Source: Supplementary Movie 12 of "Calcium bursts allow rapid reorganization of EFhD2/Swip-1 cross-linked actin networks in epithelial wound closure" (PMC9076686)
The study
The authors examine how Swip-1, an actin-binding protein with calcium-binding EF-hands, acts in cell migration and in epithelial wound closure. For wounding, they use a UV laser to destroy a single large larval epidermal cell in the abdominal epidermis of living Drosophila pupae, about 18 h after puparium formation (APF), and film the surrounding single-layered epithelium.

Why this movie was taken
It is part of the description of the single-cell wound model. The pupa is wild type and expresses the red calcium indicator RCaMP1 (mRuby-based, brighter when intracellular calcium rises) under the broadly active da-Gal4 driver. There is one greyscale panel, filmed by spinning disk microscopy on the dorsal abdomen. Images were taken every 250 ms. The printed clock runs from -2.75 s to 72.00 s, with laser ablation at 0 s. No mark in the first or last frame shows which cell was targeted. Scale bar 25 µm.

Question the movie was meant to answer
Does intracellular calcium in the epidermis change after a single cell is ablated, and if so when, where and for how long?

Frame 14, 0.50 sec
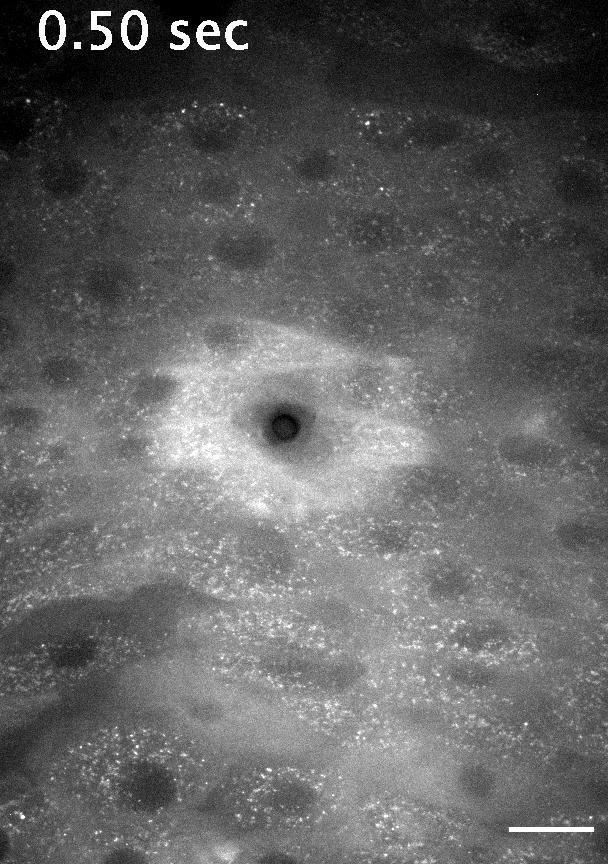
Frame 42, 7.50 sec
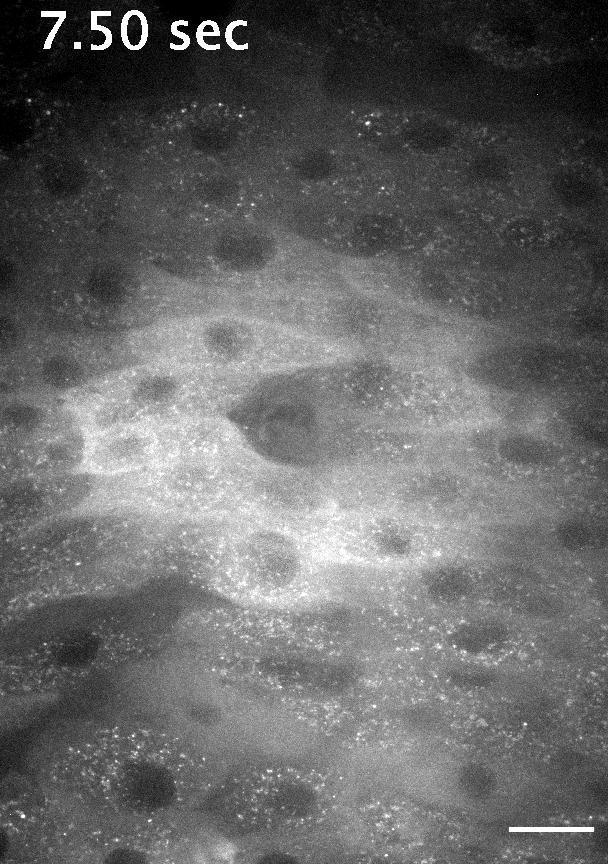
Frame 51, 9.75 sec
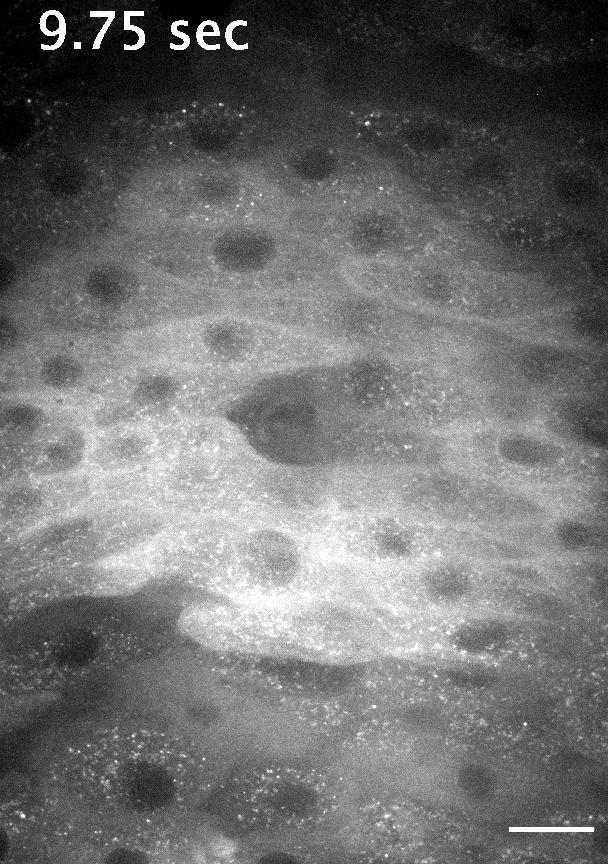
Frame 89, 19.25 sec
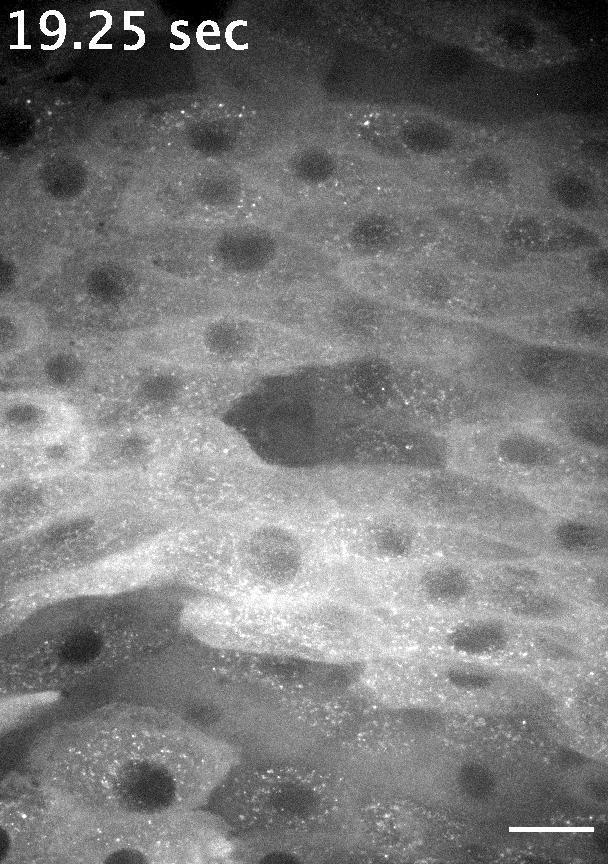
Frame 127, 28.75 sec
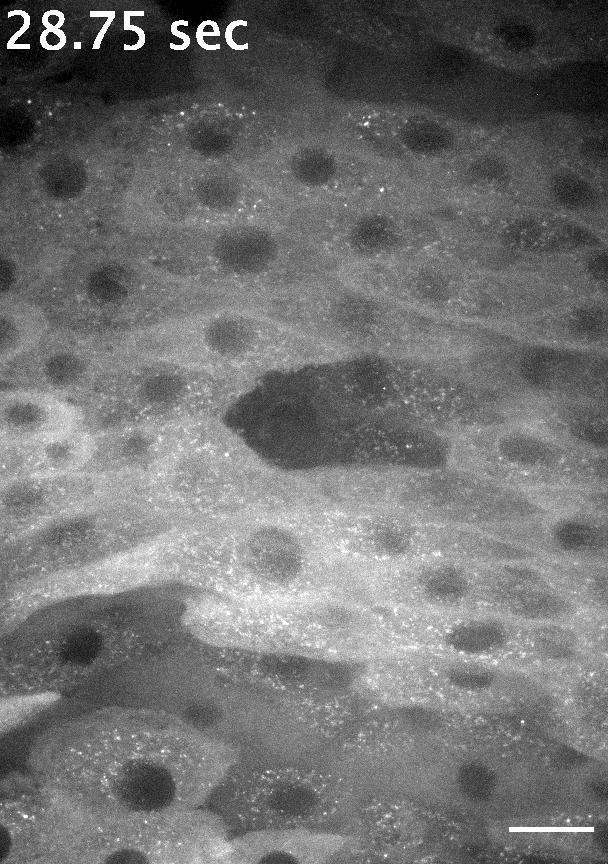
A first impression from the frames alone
Calcium response skips a band of silent epidermal cells and restarts beyond it. Seen: cells between the main responding zone and the lower outliers never brighten above their bleaching trend. Beyond them a large cell ignites at about 16 s, starting at its end bordering the silent band, followed by a pointed neighbour by about 17 s and further cells by about 21 s. Known: fly wound calcium can spread by gap junctions or by extracellular cues acting on receptors. Inference: silent cells may pass IP3 on without releasing calcium, lack receptors or full ER stores, or be bypassed by an extracellular or subepidermal cue. A route through cells outside the field or focal plane is also possible. The silent cells might belong to a distinct domain, for example near a segment border, but no marker shows this.

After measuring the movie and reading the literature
Wound calcium restarts beyond a poorly responding strip
In one film of one wounded fly pupa, a calcium signal halted at a strip of skin cells that showed little or no rise in the imaged plane, and about 2 to 6 seconds late, compared with other directions, it restarted in a large cell beyond the strip.

The tests that would decide this cannot be run here: there is no z-stack, no calcium-insensitive reference, no second calcium movie and no genetic block. What follows is one event in one pupa.

The wound wave pauses between about 3 and 7 s, then expands again and reaches about 108 µm above the wound by 13 s. Below, it halts at an oblique line roughly 70 µm out. At 16.25 s a large cell beyond that line ignites at its right tip. Calcium sweeps leftward through it in about a second, and the pointed cell, the bottom cell and a second bottom cell follow. At the tip's distance, 21 of 24 responding sectors had already fired, at 10.0-14.2 s, so the tip is 2-6 s late.

The first reader's claim that the intervening cells never brighten is too strong. Eight of 22 band ROIs step by 5.6-17.6%, and only one of six nucleated band cells is cleanly silent. Some weak steps are light from bright neighbours: the dim cell's nucleus also rises by 5-6%, although the indicator is excluded from nuclei. Others keep their own time, such as the right-hand neighbour at 19-20 s, after the large cell fired.

A core remains: seven of seven ROIs there step by at most 1.5%, where an injected 3% step is found in seven of seven and responders rise by 27-39%. Four of the seven slightly exceed their late-window null, and one passes the detection rule without injection, so 'silent' means below about 2-3%. The gap from the ignition patch to earlier visible responses is 19-24 µm at moderate thresholds, 14.6 µm at a lower one, and zero at the two most sensitive slow settings. A broken chain is therefore likely in this plane but not proven.

What is seen is a late ignition beyond a poorly responding strip. The mechanism is untested. A cue crossing low-response cells without amplification fits the flat core, the delay and the start at the tip facing the core. A chain below the focal plane, or through the dim cell that fired a second earlier, is almost as likely.

Fig. 4e stops at 12 s and calls the wave circular; nothing else I read in the paper mentions silent cells or a restart. The nearest opened work is the embryo wound wave that ends at unlinked cells. What is left as new is a single restart beyond such a stop. The most relevant notum papers could not be opened.

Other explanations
1. Continuous chain that is out of focus or too dim to see (about 43%). For: weak responders at the band's edges (dark cell 14.5-15 s, strip beside it 15.25 s) fire just before the large cell, whose top edge is only 9-12 µm from stepped areas; haze over the core; gap vanishes at the lowest thresholds. Against: ignition is at the far right tip, not at the top-left edge nearest these responders; 7 of 7 core ROIs flat.
2. Ligand spreading freely from the wound, timed by distance alone (a version of the best explanation, unlikely in simple form). Against: 21 of 24 sectors at the same distance fire earlier.
3. Entry from outside the frame (below 5%). Against: the large cell lights from its right tip, before the pointed cell's strong step and the bottom cell. For: the pointed cell's area already rose at 14-16 s (0.88 to 1.05 F0), probably light from the dark cell.
4. Spontaneous firing (below 3%): one event cannot exclude it, but ordered spread follows.
5. Splice, saturation or bleaching causing the ignition: contradicted by checks.

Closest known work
Nearest opened: PMC3629559 (passages), Drosophila embryo wound wave, cell by cell through gap junctions, response falling with distance, ending at once at cells not yet junctionally linked. Same: wound wave and a stopping line. Left as new: a restart beyond a poorly responding strip, seen once.
PMC4980486 (passages): wing disc wave stops at the boundary of an inx2 mutant clone. Differs: genetic barrier, no restart in the passage.
PMC5640625 (passages): cultured astrocyte waves use gap junctions nearby and extracellular ATP farther out. Same: a diffusible second route. Differs: cultured mammalian cells.
PMC5317010 (passages): disc spikes and waves; no jump in the passages.
From memory, not opened: notum Gbp/Mthl10 work and insect segment-border dye coupling. Three tried ids were not in the open collection.

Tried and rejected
Whole band silent: rejected (8 of 22 ROIs step; 4 of 6 nucleated cells step at least weakly). 'Wide gap at any threshold': rejected, 0-23 µm by detector. '4-6 s late': corrected to 2-6 s. 'Nucleus spared, so no blur': withdrawn for the dark cell (nucleus steps 5-6%). Entry from pointed or bottom cell: rejected by order. Timing by distance alone: rejected. Pixel map at the 99th-percentile null (7.7 grey levels) is too insensitive for weak steps, and 24.7% of its band box, drawn to include neighbouring responders, exceeded it. Segment border or tendon identity: no marker, not testable.

